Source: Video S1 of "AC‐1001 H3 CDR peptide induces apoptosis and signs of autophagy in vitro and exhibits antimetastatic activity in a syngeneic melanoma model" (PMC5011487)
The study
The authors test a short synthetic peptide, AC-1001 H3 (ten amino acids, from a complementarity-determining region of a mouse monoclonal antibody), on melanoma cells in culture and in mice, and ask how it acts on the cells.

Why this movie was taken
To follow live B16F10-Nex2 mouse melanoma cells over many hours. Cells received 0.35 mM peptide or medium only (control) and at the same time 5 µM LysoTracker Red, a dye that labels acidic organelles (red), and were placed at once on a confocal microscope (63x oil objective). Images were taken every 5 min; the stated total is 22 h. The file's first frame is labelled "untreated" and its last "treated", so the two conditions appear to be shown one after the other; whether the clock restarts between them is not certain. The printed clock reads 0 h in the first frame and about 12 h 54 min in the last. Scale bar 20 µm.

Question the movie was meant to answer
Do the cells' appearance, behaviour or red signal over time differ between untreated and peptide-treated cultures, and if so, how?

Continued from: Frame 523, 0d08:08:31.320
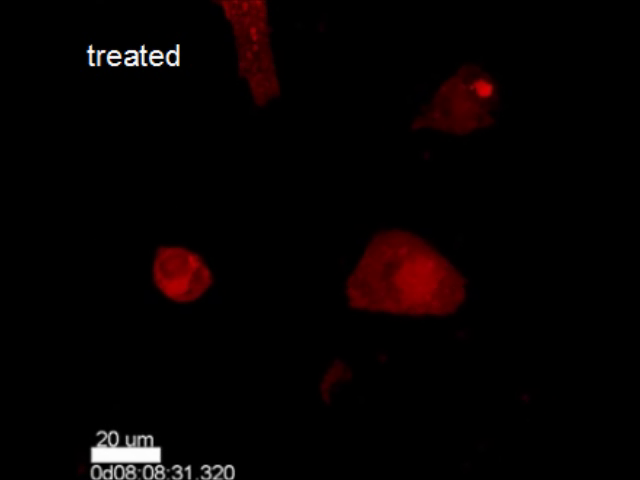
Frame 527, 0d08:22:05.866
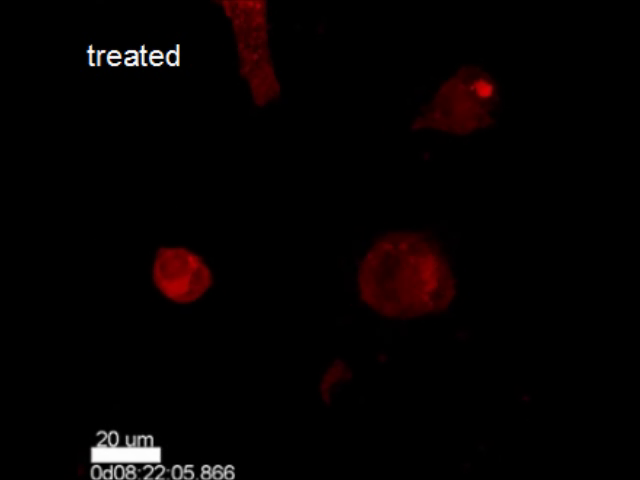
The largest treated cell abruptly loses both its anchored shape and its dye. In about 13 min its angular outline, roughly 35 µm across, becomes a nearly round one about 29 µm across, with only a blunt remnant of the lower corner on one flank. Its height in the plane barely changes, so the remaining corner adhesions probably yielded and cortical tension drew the sides inward. This is much faster than its gradual corner softening over the previous hours.

Its total LysoTracker signal falls by about 43% in the same step, while the other cells and nearby debris stay steady, so bleaching is not the cause. The central mass dims and breaks into an irregular band along one flank, with a few puncta near the upper margin. Failing acidity or a leaky membrane could explain this, though a height change shifting the confocal plane could contribute. The uppermost cell also lost much of its dye within one step, so early death is plausible here too. Mitotic rounding, as in the untreated culture, is not excluded, although the persistent dim, probably nuclear area and uneven dye fit it less well.

The other cells hardly change, so responses remain unsynchronised.

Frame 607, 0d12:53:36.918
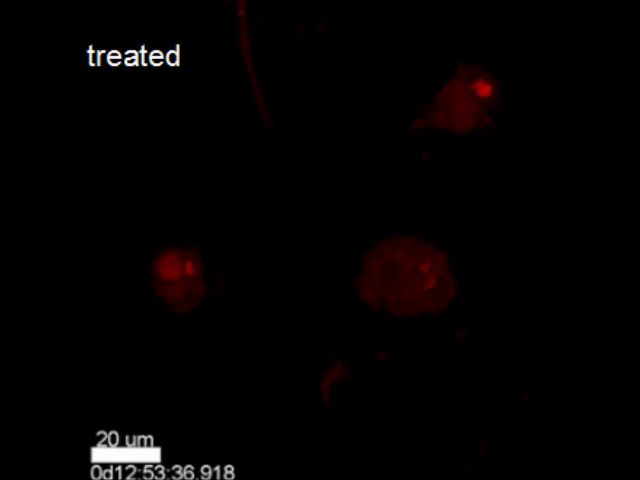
The treated cells fail one after another, and the small cell probably dies last, by swelling and leaking. It first contracts smoothly from about 17 to 14 µm. Between 12 h 13 min and 12 h 26 min its area then grows by about a fifth while it loses some 15% of its dye; its outline turns ragged and a faint, dye-poor bleb bulges from one side. Such swelling accompanies membrane permeabilisation in regulated necrosis (PMC10657445), so a necrotic end, primary or after apoptosis, fits. A dye-rich sphere about 7 µm wide stands out where the rimmed compartment was, perhaps a condensed nucleus taking up released dye, or a vacuole; the bright spot beside it was there before.

The largest cell neither divides nor respreads in 4.5 h, which argues against the mitotic rounding I left open. It shows blunt knobs about 4 µm wide from 8 h 36 min, probably blebs. Its band shrinks to a few puncta as LysoTracker fades, suggesting lost acidity or bleaching. The uppermost cell stays inert.

The edge cell's process thins from about 10 to 2 µm while its tip reaches up to 10 µm further, then fades slightly, as if cytoplasm withdraws from an anchored tail. That cell may still be alive.

Untreated cells stayed spread, motile and dividing, so peptide toxicity is likely, but few cells were followed and the death pathway remains unidentified.

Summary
B16F10-Nex2 cells move by coupling actin-driven protrusion to adhesion turnover and myosin contraction, while the V-ATPase keeps their lysosomes acidic enough to trap LysoTracker. In the untreated culture one cell migrated from the first 40 min, its tails stretching on pinned adhesions and then snapping in (2 h 43 min). It repeatedly reached its neighbour and usually withdrew, its arms thinning to threads before recoiling within 13 min. It divided between 17 h 25 min and 17 h 39 min, and its daughters respread and migrated. LysoTracker haze resolved into perinuclear puncta that persisted past 21 h.

The treated culture, on a restarted clock, began compact and kept its corners for about 40 min. The cells then blunted and failed one by one, each losing dye within a single 13-min step: the uppermost lost about 40% by 4 h 04 min, bulged faintly and shrank by 4 h 45 min; the largest rounded and lost about 43% near 8 h 20 min; the small one swelled, blebbed and dimmed by 12 h 26 min. An edge cell advanced about 25 µm by 6 h 47 min, then thinned to a process. Most LysoTracker signal faded, leaving a few dense remnants.

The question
Partly. Behaviour clearly differs: at 12 h 13 min untreated cells are spread and motile with many perinuclear puncta, whereas at 12 h 54 min the three central treated cells are shrunken, rounded or ragged and dim, with one or a few bright spots. These frames support toxicity within 4-13 h. The early and late treated frames show the decline occurring within the same cells.

The 0 h frames weaken the comparison, because treated cells already looked compact. There are few cells, one field per condition and no viability marker. LysoTracker dimmed gradually in both cultures, and so did stationary debris, so bleaching contributes; it cannot explain the abrupt losses, which hit one cell at a time. One treated cell's signal rose by about a quarter for some 2 h before it failed, but the movie shows no general, lasting rise in acidic signal and cannot identify the death pathway or establish autophagy.

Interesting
1. LysoTracker in the uppermost treated cell coarsened into patches from about 2 h 56 min, about an hour before the sudden dye loss. Lysosomal clustering or damage may precede death; confidence is low, from one cell. Galectin-3 puncta, LAMP1 imaging and a viability dye in many cells would test the order.

2. All three central cells lost dye in one step and showed faint bulges, during or soon after it, and none broke into the separate bodies typical of late apoptosis; the uppermost stayed in place for about 8 h. Membrane permeabilisation, by primary necrosis or after apoptosis, could explain this. The steps are clear; the mechanism is uncertain. Caspase-3 reporters, annexin V with propidium iodide, and caspase or necroptosis inhibitors would help.

3. A dye-rich sphere about 7 µm wide appeared in the small cell where a rimmed compartment had been. It could be a condensed nucleus binding dye or a large vacuole; I cannot choose. A DNA stain, LAMP1 and a ratiometric pH probe, or electron microscopy, would distinguish them.

